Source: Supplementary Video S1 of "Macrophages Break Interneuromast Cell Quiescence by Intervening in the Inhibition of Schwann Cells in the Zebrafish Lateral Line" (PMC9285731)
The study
The authors remove sensory organs (neuromasts) of the posterior lateral line in living zebrafish larvae, by cutting the tail fin or by chemical-genetic ablation, and study how the remaining lateral line cells respond and what controls that response.

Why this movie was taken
It is part of the basic description of the lateral line after fin amputation. An Et(HG7L) enhancer-trap larva had its tail fin cut at 3 days post-fertilization to remove neuromasts L6-8, and was embedded in agar. EGFP (green) labels interneuromast cells and neuromast mantle cells, and more weakly some supporting cells. Single panel; the cut edge is toward the bottom. The movie belongs to the earliest of the stages the authors define; the exact time after cutting is not stated. One frame every 6 min for 6 h; clock at top right. Scale bar 25 µm. The legend says confocal, the main text light-sheet. White arrows and arrowheads were added by the authors.

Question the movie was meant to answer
How do the labelled lateral line cells near the cut behave over these hours, in shape, position and number?

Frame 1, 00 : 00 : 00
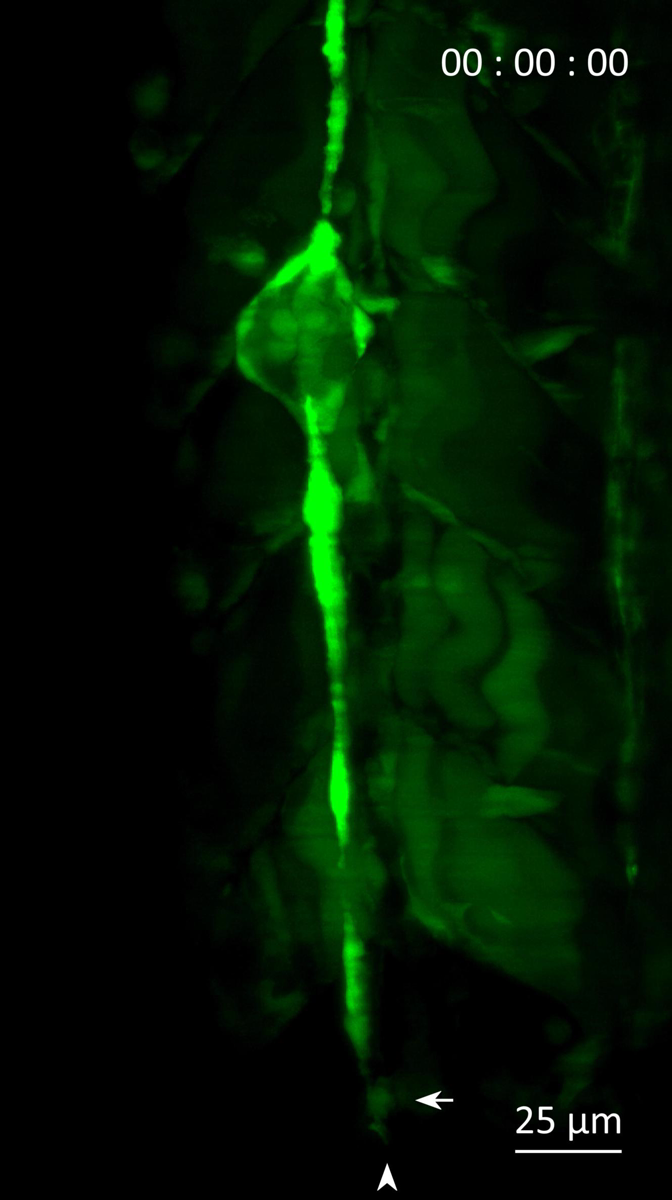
The posterior lateral line senses water movement through neuromasts, small organs joined by a thin chain of interneuromast cells. In each organ, mechanosensory hair cells sit among supporting cells, with mantle cells enclosing them. In other work, a migrating primordium lays down both organs and chain in the embryo, and the interneuromast cells then stay largely quiescent, restrained by Schwann cells along the lateral line nerve, yet able to proliferate and form new neuromasts when that restraint is lifted [PMC4823859]. Amputation removed L6-8 and severed the chain, so the movie tests whether the surviving cells stay put, move, divide or die.

At this moment one neuromast survives, probably L5. Its mantle cells form a strong EGFP rim around weakly labelled supporting cells; hair cells are not identifiable. The chain continues on both sides, and over roughly 170 µm toward the wound the interneuromast cells remain slender and in single file, their swellings probably cell bodies joined by thin processes. Beyond the last bright stretch the chain narrows, then carries a small, faint rounded patch at the authors' arrow with a short, irregular tip ahead of it at the arrowhead. These could be a broad protrusion bearing a fine one, or remnants of damaged cells. The wavy muscle fibres nearby have probably recoiled after the cut. There is no cluster resembling a new organ; one frame cannot show movement.

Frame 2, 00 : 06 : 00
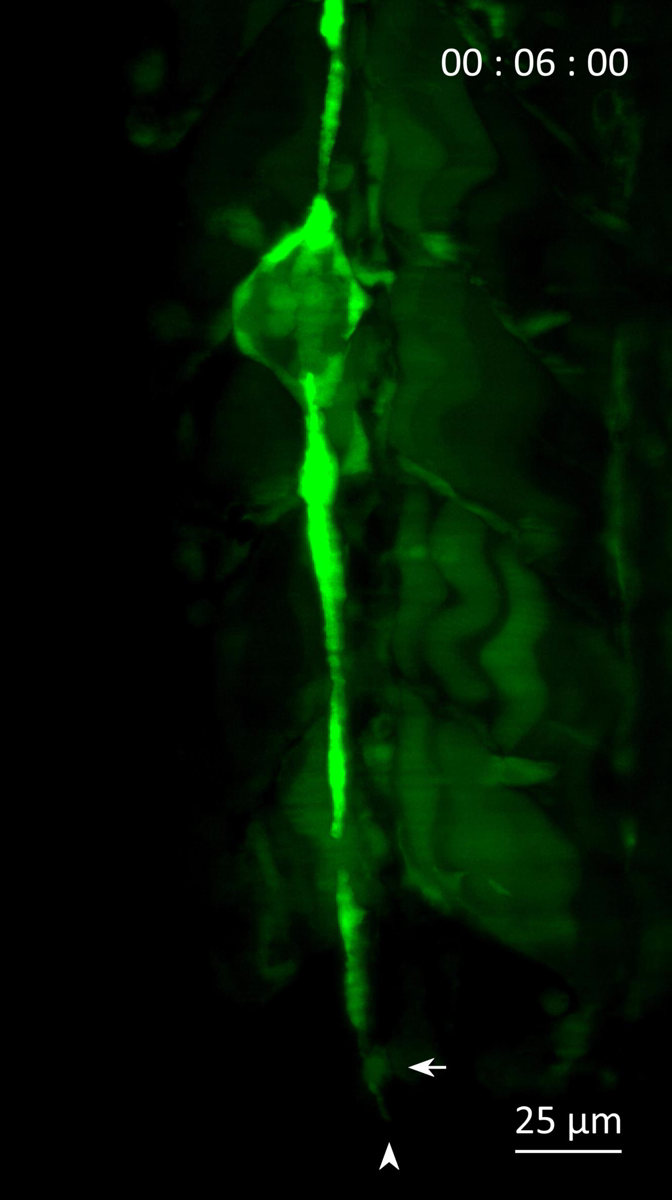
The interneuromast cell nearest the cut is probably probing the tissue ahead of it. Its tip, short and irregular six minutes ago, is now a finer, straighter filament pointing toward the wound, and it reaches about 2 µm farther relative to the neighbouring muscle. The comparison is with muscle because the whole larva has shifted about 7 µm headward in the agar. The small rounded patch behind the filament stays where it was, so only the fine end changes. This favours a living, actin-driven protrusion over the cell remnants considered earlier, but a small focus change could also reveal a filament that was already there, so the next frames must show whether it keeps extending.

Behind it, the chain stays in single file. The narrow, weakly labelled stretch between the last two cells persists, so it is unclear whether a thin process still links them. The mantle cells still enclose the supporting cells, and no labelled cell visibly divides, dies or leaves the chain. If movement is beginning, it starts at the tip, with no detectable advance of the organ.

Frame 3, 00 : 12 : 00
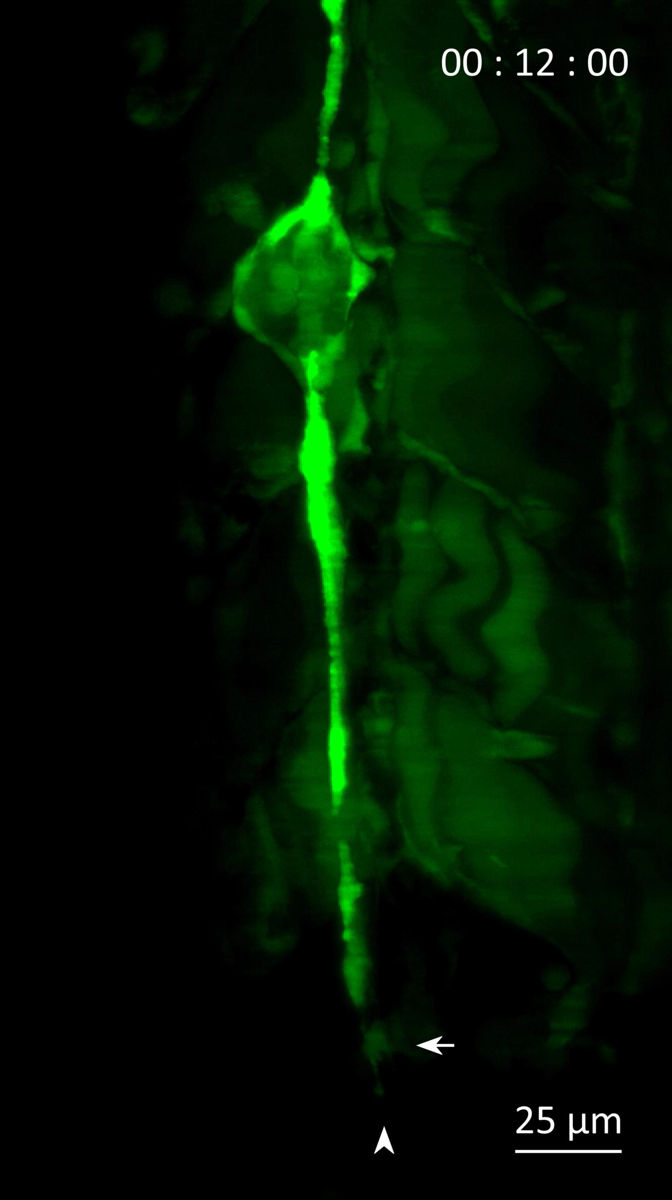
The leading interneuromast cell has probably paused its probing rather than begun to migrate. Its fine filament still points toward the wound, but its tip keeps the same distance from the nearby muscle to within about 1 µm, so the possible extension of the last interval did not continue. The shift of neuromast, chain and muscle together toward the head is movement of the whole larva, perhaps with slight tissue shortening near the cut, not cell migration. The filament's persistence makes a real process more likely, though a passive remnant would also stay put.

Just below the neuromast, the labelled strand joining organ and chain is narrower at one point. A mantle or interneuromast cell may be thinning its contact there, but a small tilt or focus change could look the same. The weak stretch between the last two cells remains, the mantle rim still encloses the supporting cells, and no labelled cell visibly divides or dies.

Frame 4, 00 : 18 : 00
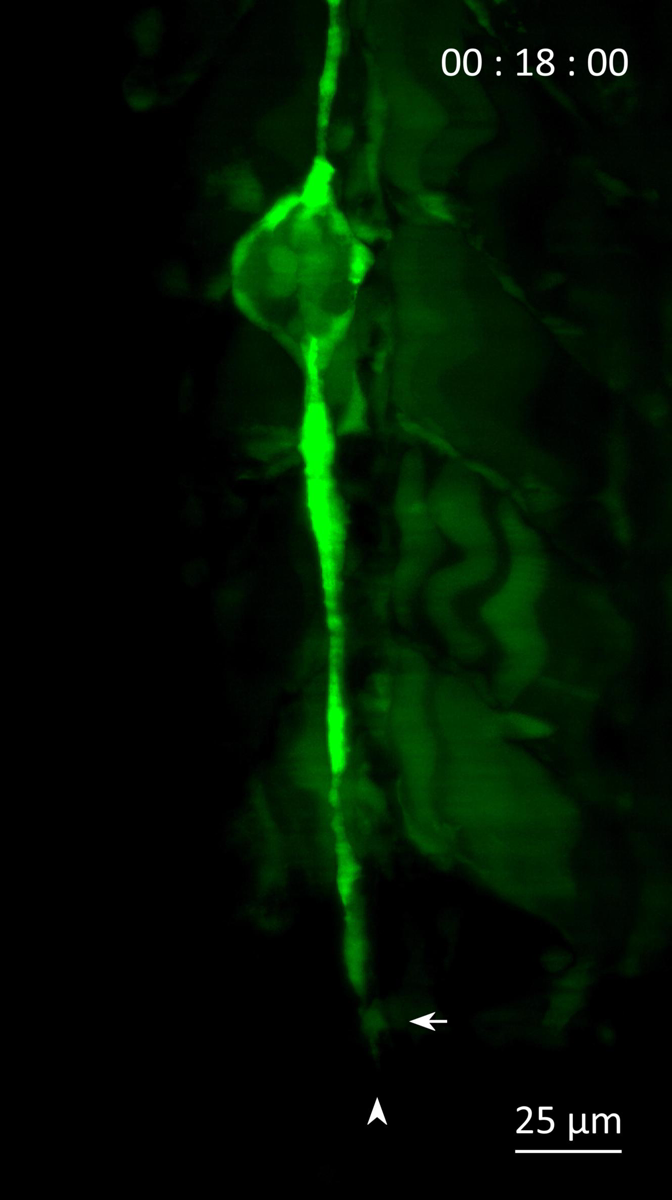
The interneuromast chain is probably still physically continuous up to its last cell. The weak stretch between the last two cells now holds a thin, unbroken labelled process, so the leading cell has either kept a contact that was too faint to see or just strengthened it. Such a link would let the chain hold, or later move, as a unit, but six minutes cannot separate the two.

The leading cell's filament has shortened by roughly 3 µm relative to nearby muscle and is fainter. Extension, pause and now withdrawal would fit exploratory probing without net advance, though a focus change could also hide its end. Such a change is likely: a rounded, weakly labelled cell, perhaps a hair cell, is now clearer inside the mantle rim.

The pinch below the neuromast is gone, so my suggestion that a cell was thinning its contact there loses support. No labelled cell visibly divides or dies, and the organ shifts only with the body.

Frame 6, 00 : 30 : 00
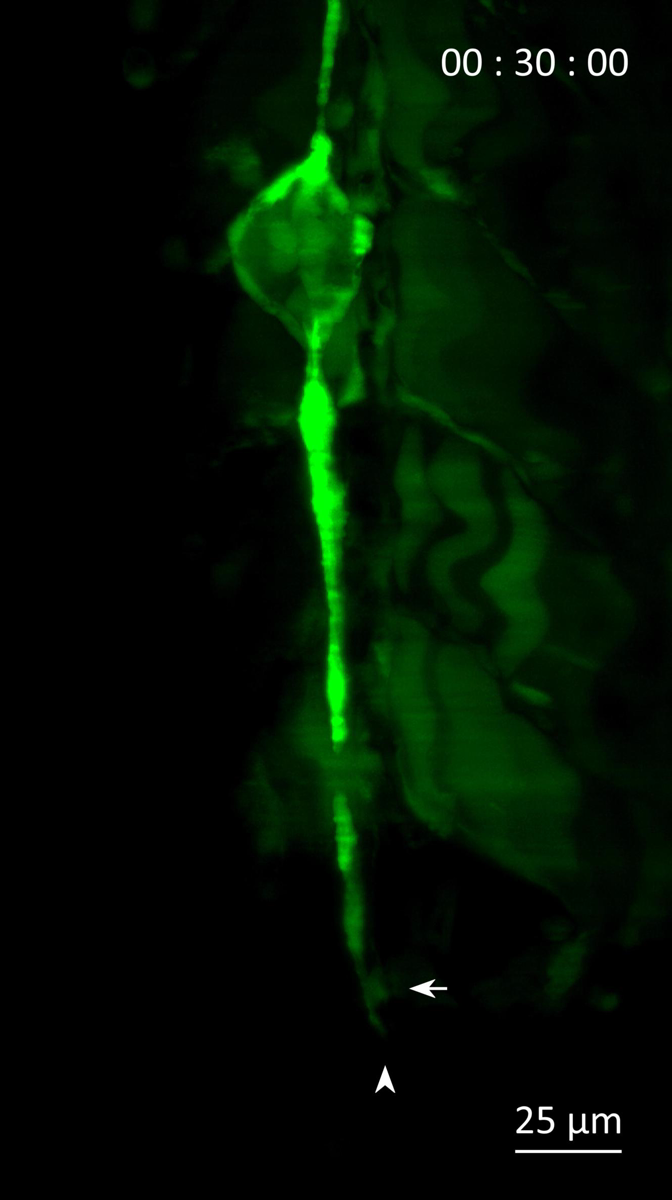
The leading interneuromast cell is probably still probing at its tip without moving its body. Its filament is clear again and reaches 1-2 µm farther toward the wound relative to the tissue near the cut, recovering part of the earlier withdrawal. The swellings behind it shift only with the larva, so there is no net migration.

The link between the last two interneuromast cells has faded over twelve minutes to a dark stretch of about 10 µm, yet their bodies have not clearly moved apart. A contact broken under tension should let the ends recoil, so a very thin process slipping out of focus is more likely than detachment, though withdrawal remains possible. This weakens my suggestion that the contact was being strengthened.

In the neuromast, the mantle rim holds its shape. I suggested the rounded, weakly labelled cell was a hair cell; given this line's expression, it is more likely a supporting cell. No labelled cell visibly divides or dies.

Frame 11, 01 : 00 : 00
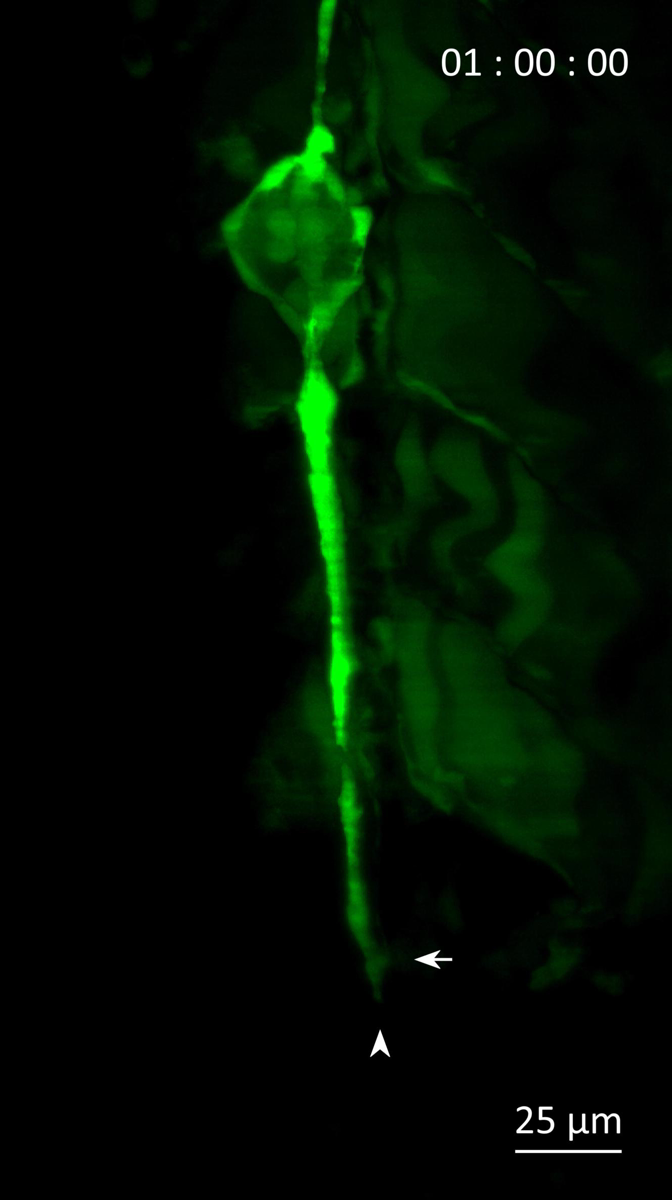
The leading interneuromast cell is still attached to the chain and is reshaping its front, without migration toward the wound. A thin labelled process again crosses part of the stretch that had gone dark, which fits a fine link that moves in and out of focus better than detachment. The filament shortens by about 4 µm within the first twelve minutes, and by 00:48-00:54 the patch at the front has spread into a broad, flat, faintly labelled end like a small lamellipodium; by the hour it is pointed again. Switching between a broad and a thin front within minutes fits actin-driven probing, though focus contributes.

The tip ends up about 5 µm closer to the neuromast. Muscle near the cut also comes about 2-3 µm closer, through shortening of the stump or a slight roll of the larva, so roughly half of the change is tissue shift and the rest is withdrawal by the cell. The chain's swellings look smoother and more continuous, possibly because the cells are slightly compressed lengthwise.

Several rounded supporting-cell profiles stay within the mantle rim, and no labelled cell visibly divides, dies or leaves.

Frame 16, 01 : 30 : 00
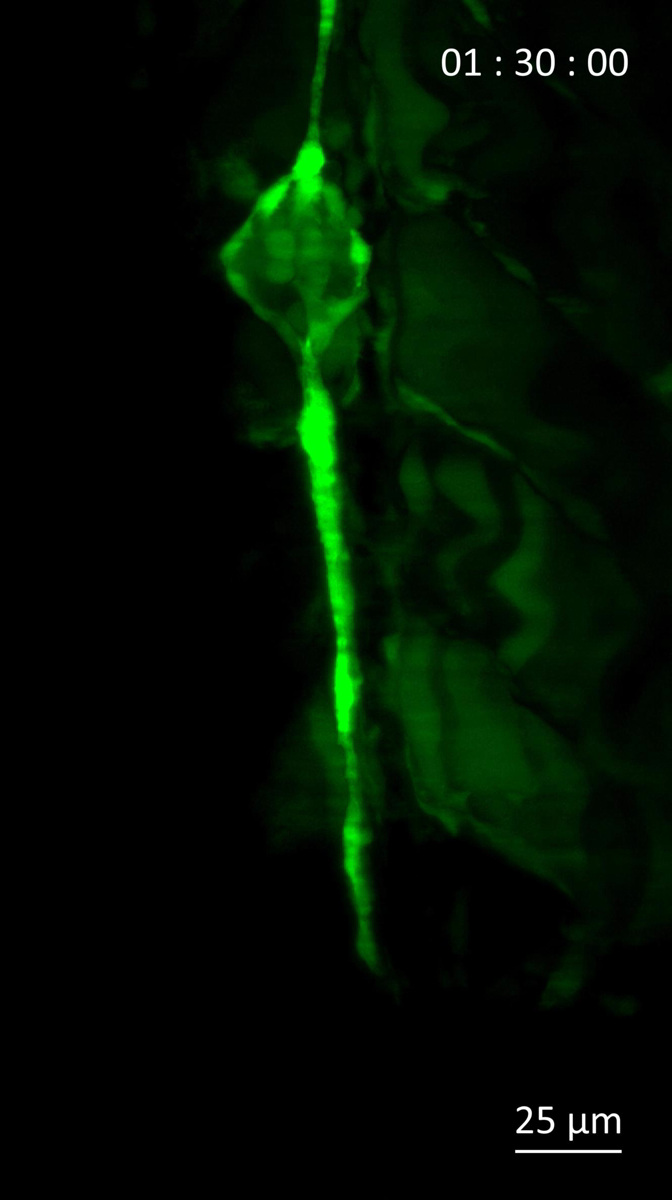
The leading interneuromast cell is pulling in its protrusions while staying joined to the chain. The pointed filament present at the hour is gone by about 01:06, leaving a small blunt knob at the front; by 01:24-01:30 the knob too has faded, leaving a blunter end with only a faint trace beyond it. Neuromast, chain and muscle meanwhile shift roughly 5 µm toward the wound with the body, yet the bright tip does not follow; relative to muscle it has withdrawn perhaps 5-10 µm. The faint trace, possibly a process slipping out of focus, makes that figure uncertain, but withdrawal in steps fits actin-driven retraction better than migration.

The thin link to the cell behind persists, so shortening occurs mainly within the last cell. Organ and muscle move back together, so this reversal is body drift. The distance between organ and cut does not recover, and the small shortening I described earlier therefore neither reverses nor grows.

Supporting cells keep their arrangement inside the mantle rim, where one mantle cell looks slightly more compact. No labelled cell visibly divides or dies.

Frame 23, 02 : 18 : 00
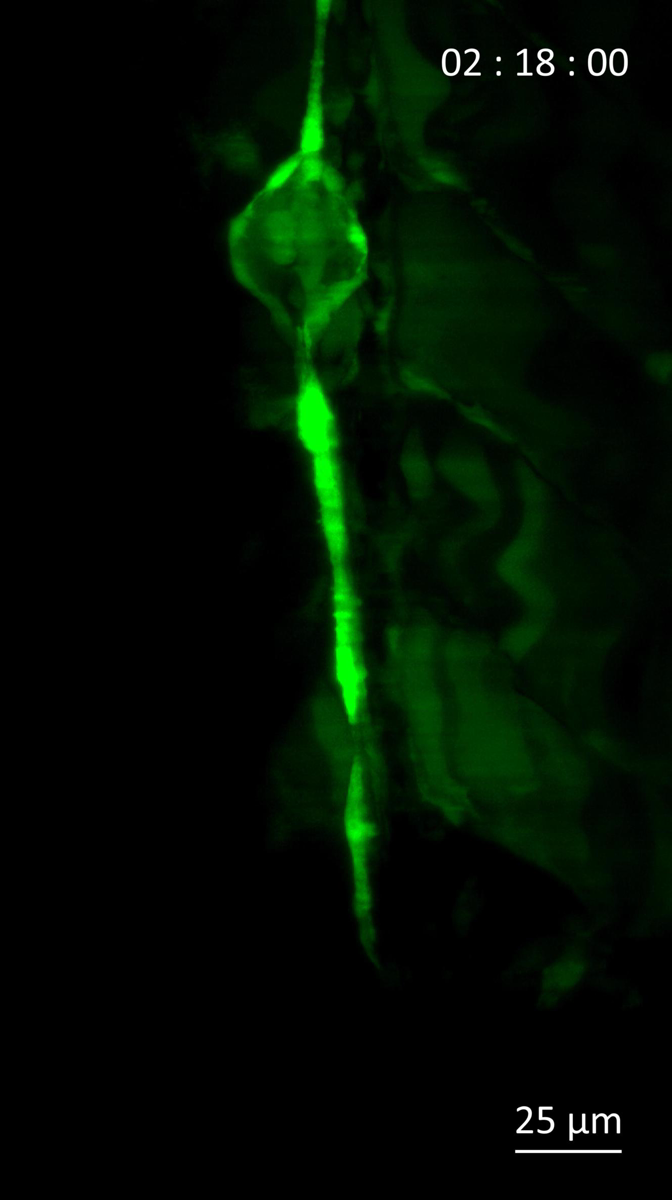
The leading interneuromast cell is still probing without migrating, and its brighter cytoplasm continues to draw back. From about 01:54 to 02:12 a fine filament stands out at its end, where the authors' arrowhead marks the tip, and by 02:18 it has partly faded again. The filament reaches no farther than the faint trace seen at 01:30, and it stays about 7 µm short of where the tip lay at the hour, relative to muscle. The earlier withdrawal has therefore not been regained. Meanwhile the brighter part of the front retreats by roughly 5 µm, so the cell's end becomes a long, thin taper. Protrusions that fail to gain stable adhesion, together with slow retraction of the cytoplasm behind them, are a likely cause, though focus affects how much of the filament is seen.

The chain's cell bodies stay in place but look more separate, as the labelled processes between them thin. The link between the last two cells is again nearly dark, yet they have not recoiled, so a fine contact probably remains. The junction with the neuromast is also fainter, showing fine parallel strands.

At the neuromast's head-side pole, the compact cell has lengthened along the chain, a shape change rather than division. The supporting cells remain enclosed, and no labelled cell visibly divides or dies.

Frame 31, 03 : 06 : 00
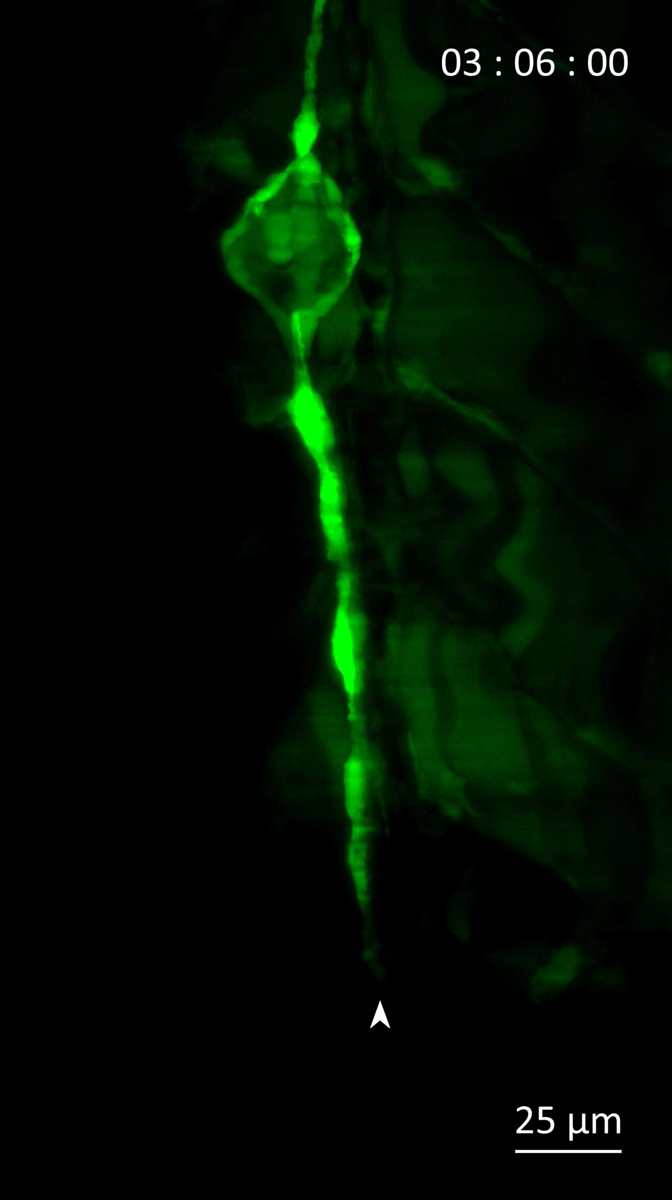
The leading interneuromast cell is keeping a foothold toward the wound while drawing cytoplasm back from it. Its tapered front has become a blunter body with a thin filament ahead. The arrowhead-marked tip pulls back by about 8 µm until 02:54, then reaches out again by 03:06 to where it was at 02:18, so probing continues without net advance.

The cell behind changes more: its swelling becomes shorter and plumper, and its brightest part shifts gradually headward by roughly 5-8 µm while nearby muscle barely moves. The nucleus and surrounding cytoplasm are probably repositioning, perhaps under contractile tension; the whole cell need not have migrated. A thin labelled link to the last cell is visible again, so these neighbours have not separated, supporting the fine contact I inferred earlier.

At the neuromast's wound-side pole, the connecting strand is sharper, from reshaping or focus. The cell at the head-side pole is compact again, so its lengthening was reversible. Two rounded supporting-cell profiles are clearer side by side, but without visible cleavage they are not evidence of division. No labelled cell visibly dies or leaves the chain.

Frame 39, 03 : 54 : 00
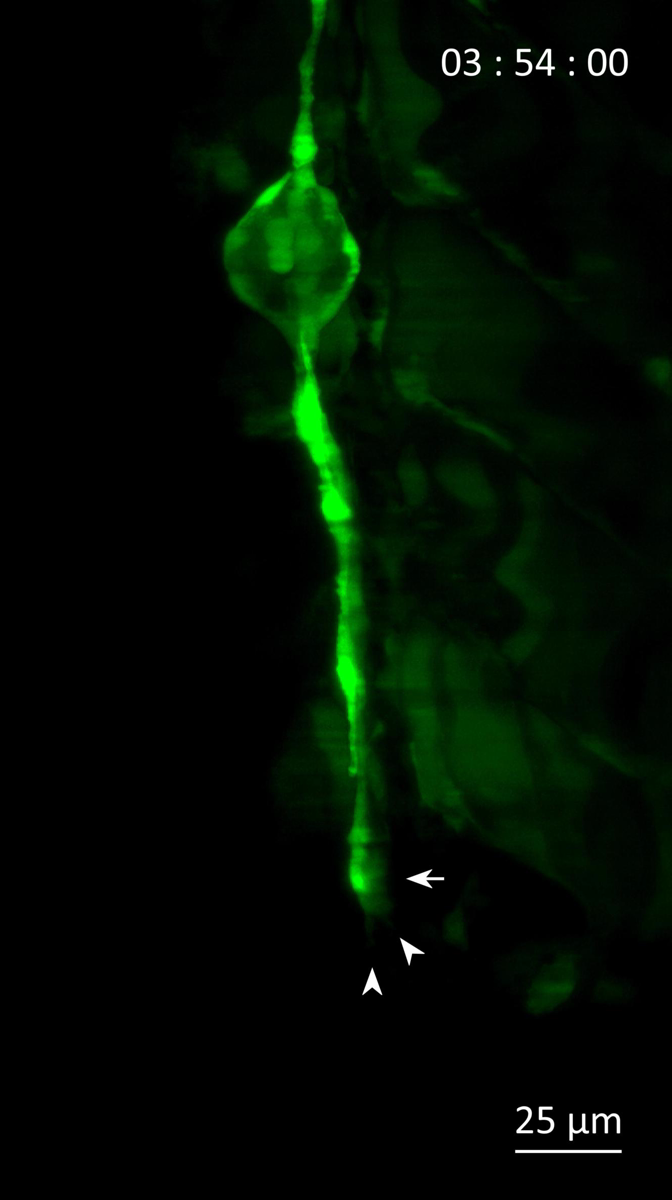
The leading interneuromast cell is switching from thin probing to a broader protrusion. From about 03:36, at the authors' arrow, a faint, thin sheet spreads from one side of its front. It reaches farthest sideways at about 03:42, roughly 10 µm across with a fine process at its corner, and is shorter by 03:48-03:54, when another very faint process marks its edge. This looks like a lamellipodium, probably built by branched actin, with fine filopodium-like extensions. A bleb is less likely, since it would usually rise and fall within minutes. The original filament meanwhile thins and shortens by roughly 10 µm, most of it between 03:18 and 03:42.

Labelled cytoplasm, perhaps with the nucleus, has gathered at this front, leaving the stretch behind it slender, the reverse of the drawing back I described earlier. The brightest part of the cell behind also moves about 7 µm toward the wound while muscle shifts only 2-3 µm, undoing its earlier headward shift. The thin link persists, so both may be preparing to advance together, but the tip has lost ground.

Nearer the neuromast, one chain cell body looks rounder and more compact, without visible cleavage. Inside the organ, two dark, rounded cells briefly stand out side by side near the wound-side pole at 03:24; two profiles were already faintly there, so this is probably rounding or focus rather than division. The organ stays put.

